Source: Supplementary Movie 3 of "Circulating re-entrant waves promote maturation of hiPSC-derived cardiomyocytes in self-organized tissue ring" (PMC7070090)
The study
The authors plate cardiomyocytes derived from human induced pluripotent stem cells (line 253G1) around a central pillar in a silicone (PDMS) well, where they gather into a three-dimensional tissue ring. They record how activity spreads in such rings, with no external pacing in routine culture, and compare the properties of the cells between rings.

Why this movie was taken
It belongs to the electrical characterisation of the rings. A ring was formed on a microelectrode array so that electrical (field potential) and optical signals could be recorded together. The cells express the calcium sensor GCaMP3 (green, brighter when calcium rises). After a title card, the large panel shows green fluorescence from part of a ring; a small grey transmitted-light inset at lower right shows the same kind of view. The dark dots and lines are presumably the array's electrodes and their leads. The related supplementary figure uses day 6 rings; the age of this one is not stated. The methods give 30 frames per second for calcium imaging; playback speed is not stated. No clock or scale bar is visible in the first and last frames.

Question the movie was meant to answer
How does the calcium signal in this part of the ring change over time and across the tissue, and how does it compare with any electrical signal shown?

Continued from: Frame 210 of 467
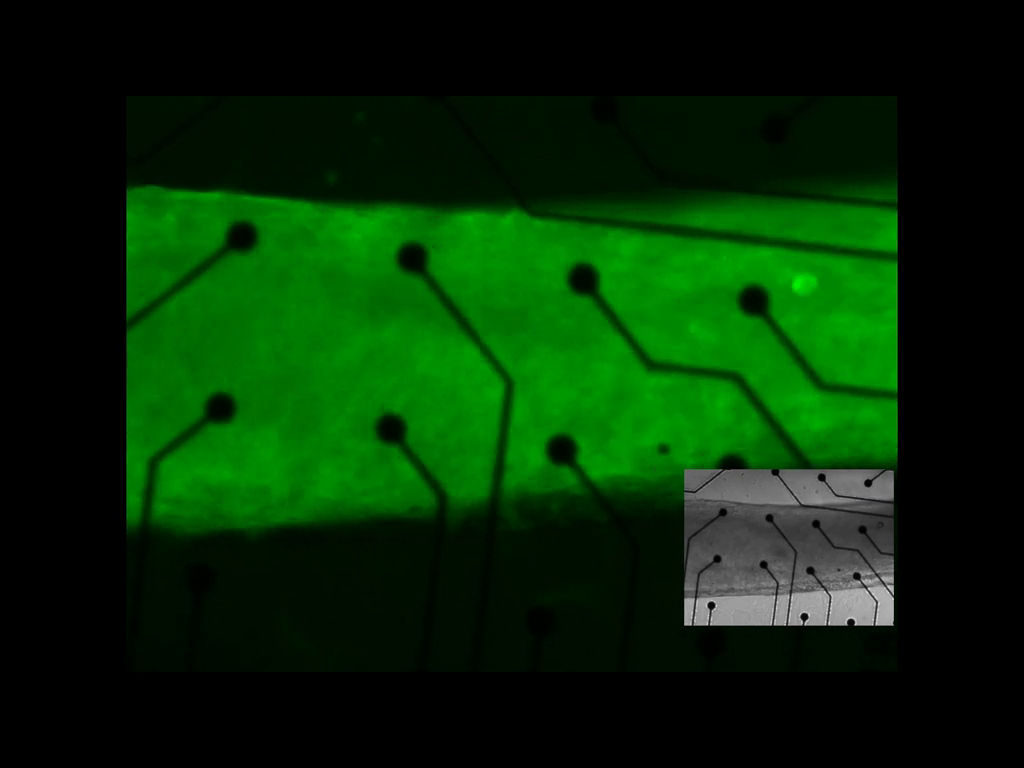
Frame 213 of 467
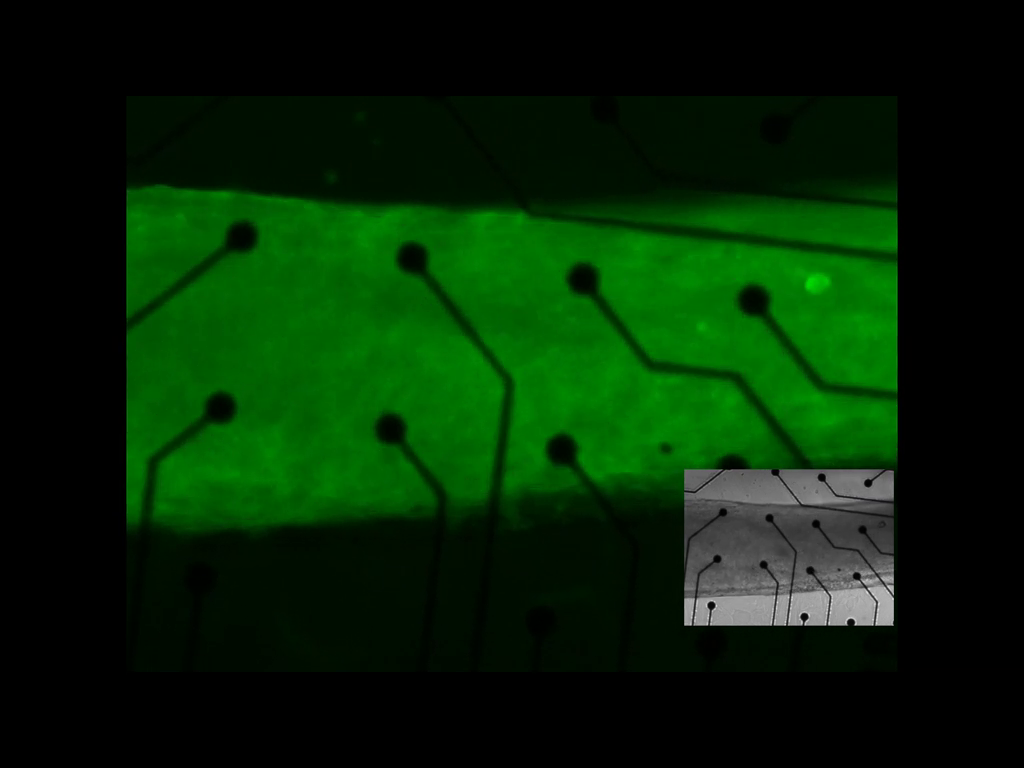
The cardiomyocytes are now in the relaxation phase of the same beat, and calcium removal reaches the whole segment. GCaMP3 dims frame by frame on both sides, including the left centre that was still bright at frame 210. The late-activated tissue is therefore following the right side down, as expected if each region runs a similar transient with a short delay. There is no new upstroke by frame 213, which fits the previous minimum near frame 204 and a cycle of about 11 frames.

Mechanical recovery slows before calcium has finished falling. The round body moves away from the left-hand electrodes in shrinking steps and has nearly stopped by frame 213; the dark speck settles by about frame 212. Probably elastic recoil does most of the return early, as crossbridges detach, while the remaining fluorescence decline partly reflects slow GCaMP3 decay. The small bright spot also sharpens as the tissue relaxes, possibly because contraction shifts the tissue in depth as well as sideways.

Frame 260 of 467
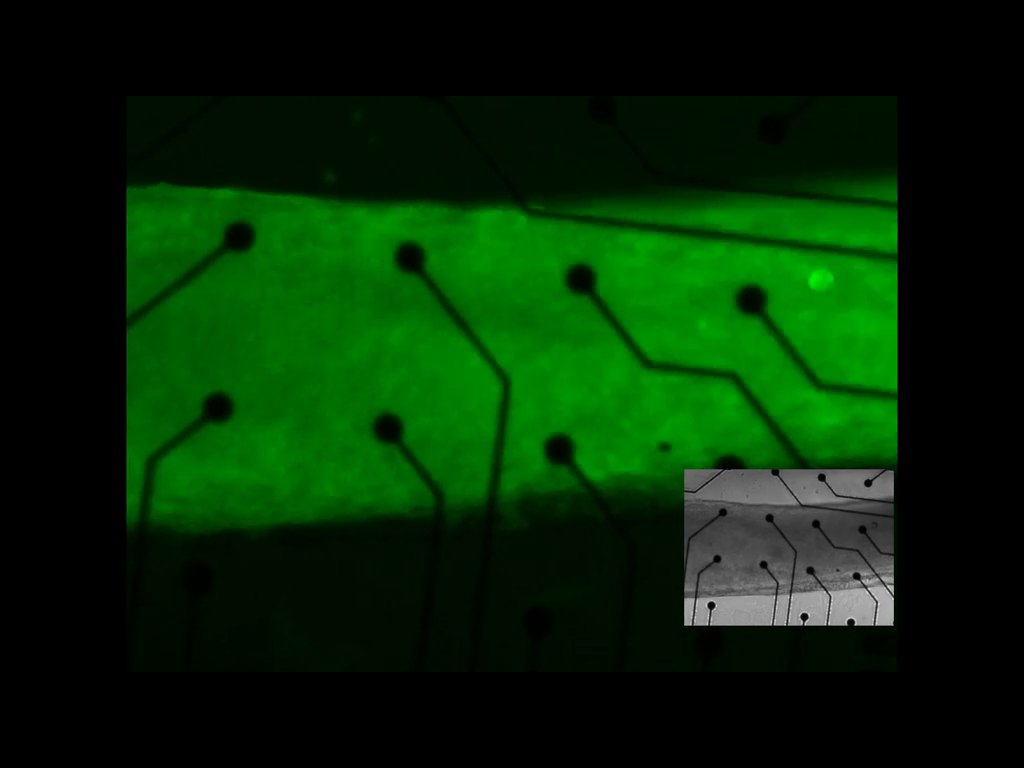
The cardiomyocytes still beat at the same pace and in the same order, about five cycles after the upstroke at frame 205. New transients appear at frames 249 and 260, keeping the 11-frame interval, and GCaMP3 again brightens first around the round body and right-hand electrodes while the left centre stays dim. The left has joined by frames 252 to 253, and the whole segment is much dimmer by frame 255. The sampled beats therefore show no reversed direction or alternation of rate.

The brief rightward pull suggested at frame 205 now recurs at both upstrokes. Relative to the fixed electrodes, the round body and, less strongly, the small bright spot move right before the main leftward pull, furthest at frames 252 to 253. This strengthens the idea that earlier-contracting tissue to the right stretches this part first, though anchorage may contribute. Such regularity fits either stable re-entry or a steady focus.

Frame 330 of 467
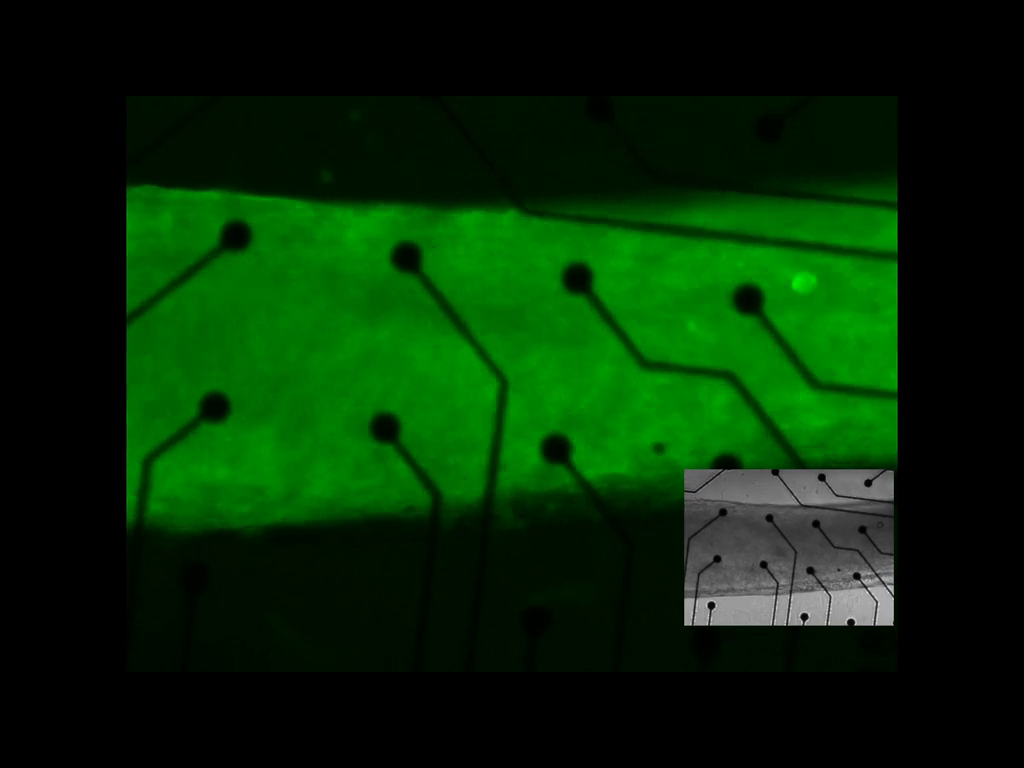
The cardiomyocytes keep the same rhythm and the same activation order six cycles after the upstroke at frame 260, so the tissue's state has not visibly changed. In the latest beat, GCaMP3 is lowest near frame 324, brightens on the right by frame 325 while the left centre is still dim, and is bright everywhere by frame 327. By frame 330 both sides are well into their decline, but the right has lost more than half of its rise and the left somewhat less than half, so recovery follows activation order.

Measured against the electrodes, because the whole view has drifted slightly, the round body again moves right at frame 325 before its leftward pull, furthest at frame 329. This supports earlier contraction to the right.

Each beat starting on time without obvious alternation suggests that cells regain excitability within one 11-frame cycle, even though fluorescence barely pauses at its minimum. A stable circulating wave needs such recovery, but so does a rapid focus, so this view leaves the source unresolved.

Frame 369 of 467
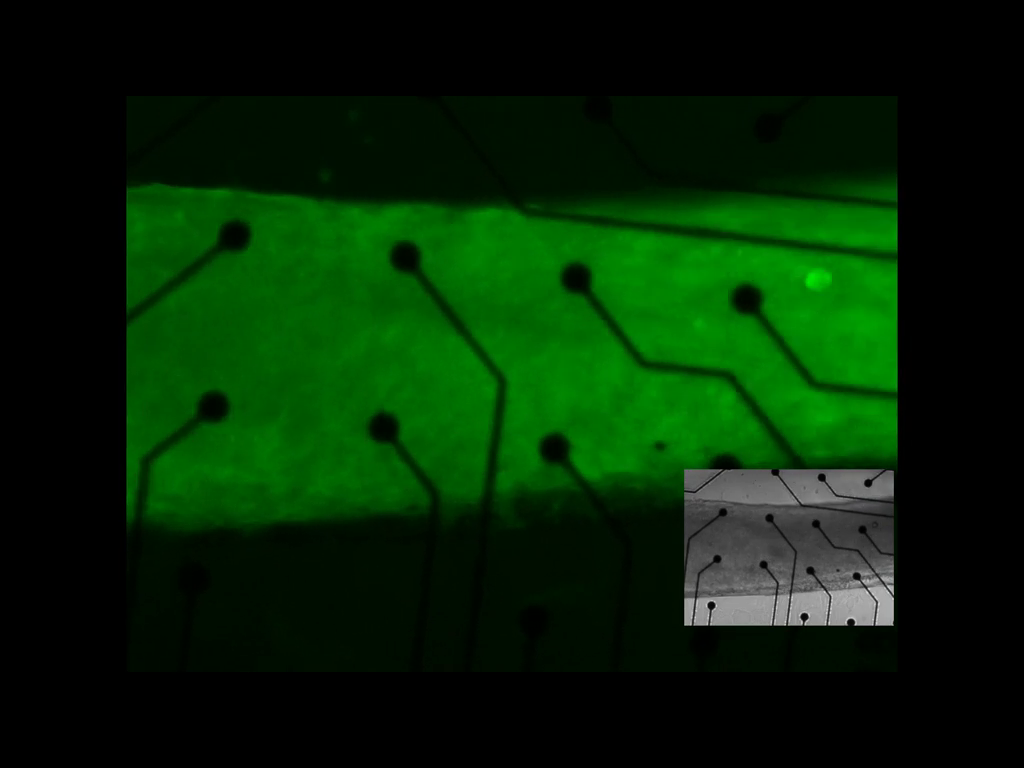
The cardiomyocytes complete another unchanged beat and begin the next at frame 369. GCaMP3 is already rising on the right at frame 358, peaks across the segment near frames 360 to 361, and falls to a minimum around frame 368. It then brightens first around the round body while the left centre stays dim. The right-side upstrokes at frames 205 and 369 are 164 frames apart, which fits 15 cycles of about 10.9 frames.

The round body snaps left between frames 359 and 361, returns mostly by frame 365, creeps, then jerks right at frame 369. Activation farther right therefore probably still stretches this tissue first.

In other work, closed-loop monolayers of human iPSC-derived cardiomyocytes without a travelling wave beat at about 32 per minute, against about 220 with one (PMC10850789), so this fast pace leans toward re-entry without excluding a rapid focus. Averaged over many beats, activation crosses the visible segment in about 0.9 frame. For a single uniform circulating wave, the segment would then span about 8% of the ring, but the whole circuit is unseen.

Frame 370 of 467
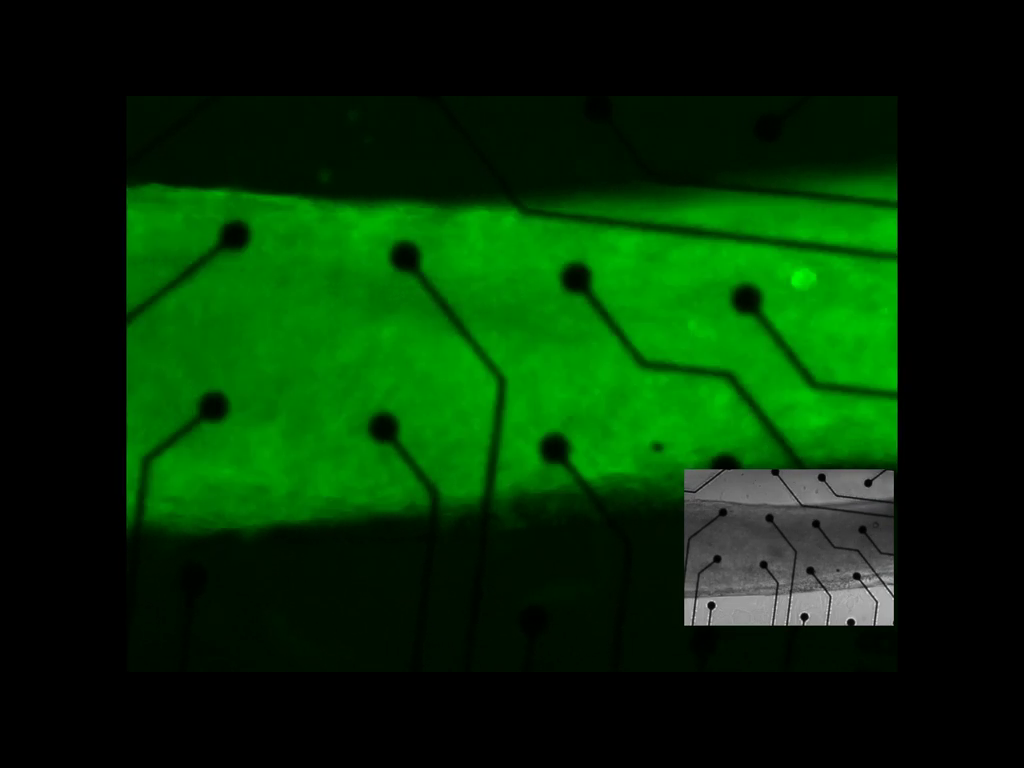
The cardiomyocytes of the left and centre now join the beat that the tissue around the round body began one frame earlier. GCaMP3 brightens strongly between the left-hand electrodes, where it was dim at frame 369, and the right rises further, so right-to-left activation through coupled cells repeats. The step is large enough that the video probably skips an acquired frame here. The left still looks slightly dimmer toward its far end; that could be the trailing wavefront or just tissue thickness.

Tissue motion reverses in the same interval. The round body, pulled right at frame 369, snaps toward the left-hand electrodes; the small bright spot shifts the same way a little over half as far, and the dark speck much less. Probably tissue to the right shortened first and stretched this part; now local and left-hand cells build force as troponin binds calcium, and the balance of pull flips. On its own the leftward pull shows no direction, but right-then-left fits a wave from the right. It does not distinguish re-entry from a focus.

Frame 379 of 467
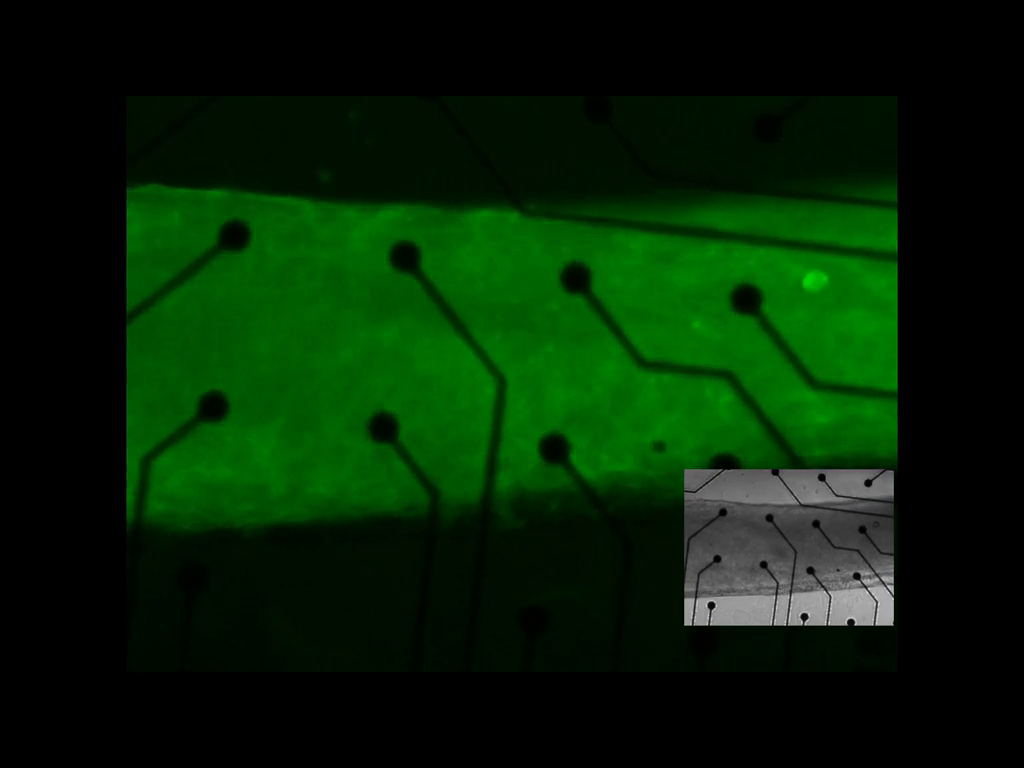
The cardiomyocytes complete this beat: they hold peak shortening for a few frames, relax, and bring calcium down across the whole segment. GCaMP3 stays high through frame 371, is falling by frame 373, and keeps falling through frame 377, while the round body remains pulled furthest left from frame 371 to 373. Force therefore outlasts peak calcium, probably because troponin releases calcium and crossbridges detach with a delay. The body has returned most of the way by frame 375, slows through frame 377, and sits slightly farther right by frame 379.

At frame 379 the tissue is still near its calcium minimum, with no clear new upstroke; the 10.9-frame cycle predicts one at about frame 380. That last shift may be the slow tail of relaxation, or the first pull from tissue beyond the view that has already activated. Rhythm and beat shape are unchanged, so the choice between re-entry and a rapid focus stays open.

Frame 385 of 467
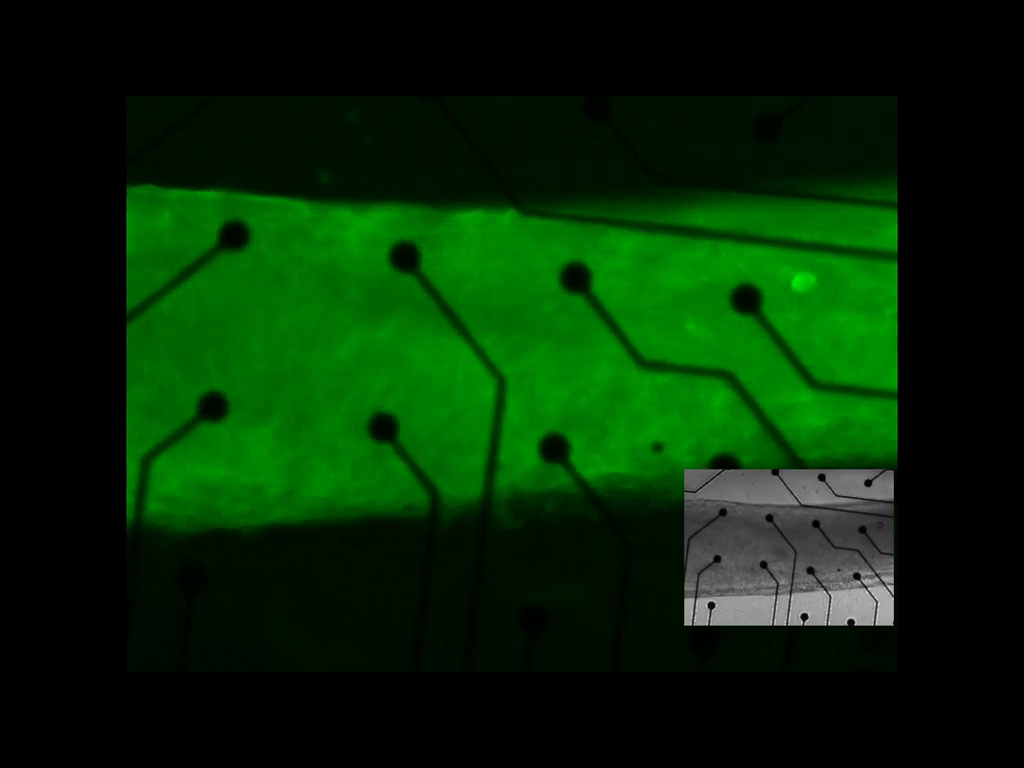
The cardiomyocytes fire the beat predicted for about frame 380, contract, and are partway through relaxing by frame 385. GCaMP3 rises sharply around the round body at frame 380 while the left centre lags. The left catches up over frames 381 to 382. By frame 385 the right has lost a larger share of its rise than the left, so both activation and recovery again fit a wave passing right to left, on top of a fixed contrast between the sides.

Shortening trails calcium: the round body moves left in steps, is furthest at frame 383 as fluorescence is already declining, then returns. The small bright spot blurs during contraction and sharpens by frame 385, supporting some movement in depth.

The rightward pull comes just before this upstroke, at frame 379, rather than with it. The body had nearly stopped by frame 378, then stepped farther right, and the small spot moved with it, which slow relaxation alone explains poorly. By frame 380 the body is already moving left; the video probably skips an acquired frame between the two, so the end of the pull is missed. The view still does not resolve the source, re-entry or focus.

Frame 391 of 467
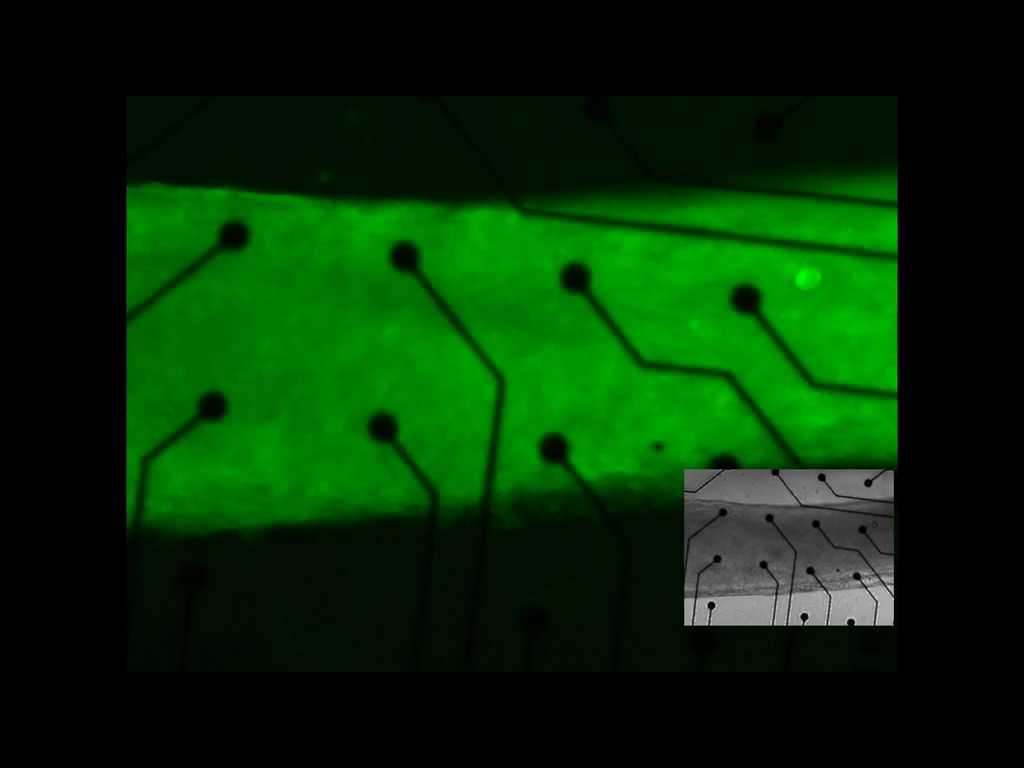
The cardiomyocytes finish clearing calcium and start the next beat on time. GCaMP3 dims across the segment to a minimum near frames 388 to 389, brightens first around the round body and right-hand electrodes at frame 390, and is joined by the left centre at frame 391. Upstrokes at frames 205 and 390 fit 17 cycles of about 10.9 frames, so the 10-frame gap since frame 380 is probably sampling, not acceleration.

The rightward pull is caught again, this time in the upstroke frame itself. The round body recovers most of its position by frame 387, barely moves through frame 389, jerks farther right at frame 390, then reverses left at frame 391. Because it had nearly stopped first, slow relaxation alone explains this poorly; earlier shortening of tissue farther right probably stretches this part before local cells build force. That supports reading the shift at frame 379 as the same pull caught early. Either re-entry or a focus could still send this wave.

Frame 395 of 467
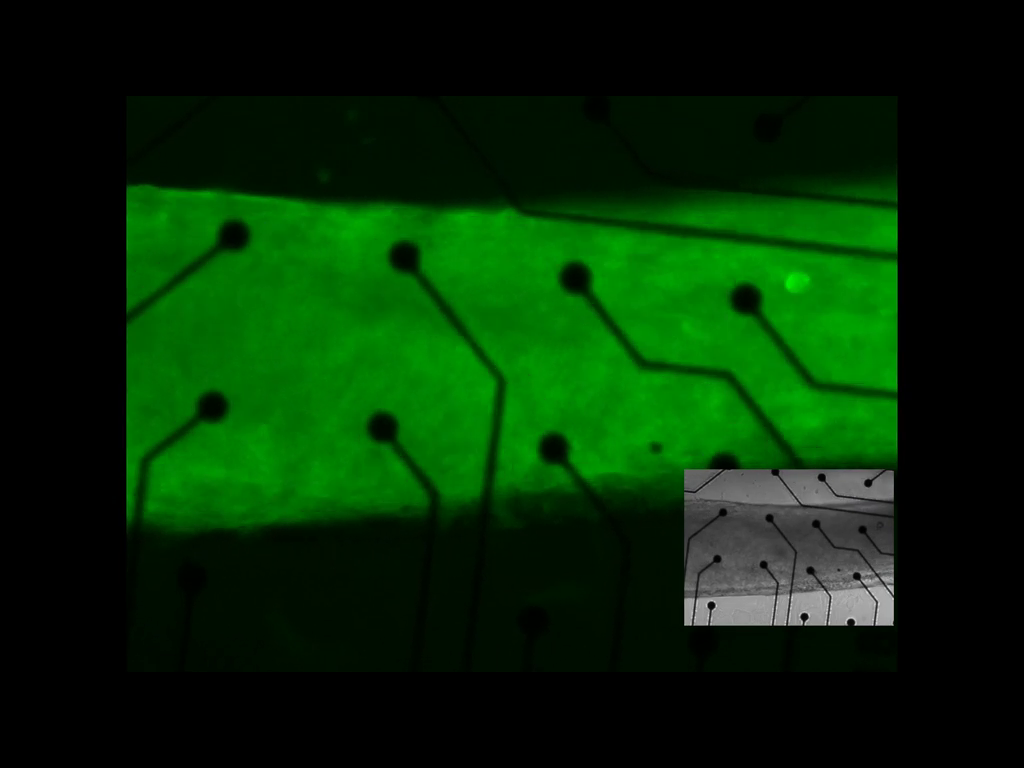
The cardiomyocytes carry this beat from calcium plateau into contraction and early relaxation. GCaMP3 stays high across the segment through about frame 394, then by frame 395 dims clearly around the round body and right-hand electrodes, while the left centre changes less. The first-activated tissue again recovers first, as expected of a wave passing right to left.

Shortening peaks late in the calcium plateau. The round body moves left toward its neighbouring electrode, is furthest at frame 394, about 11 frames after the previous peak, and starts back at frame 395. The dark speck follows with a much smaller excursion, and the small bright spot blurs, again suggesting movement in depth. The pause between frames 392 and 393 may be a repeated video frame, so it should not be read as a mechanical hold.

Rhythm and sequence are unchanged. With no field-potential trace and the rest of the ring unseen, re-entry and a rapid focus remain possible.

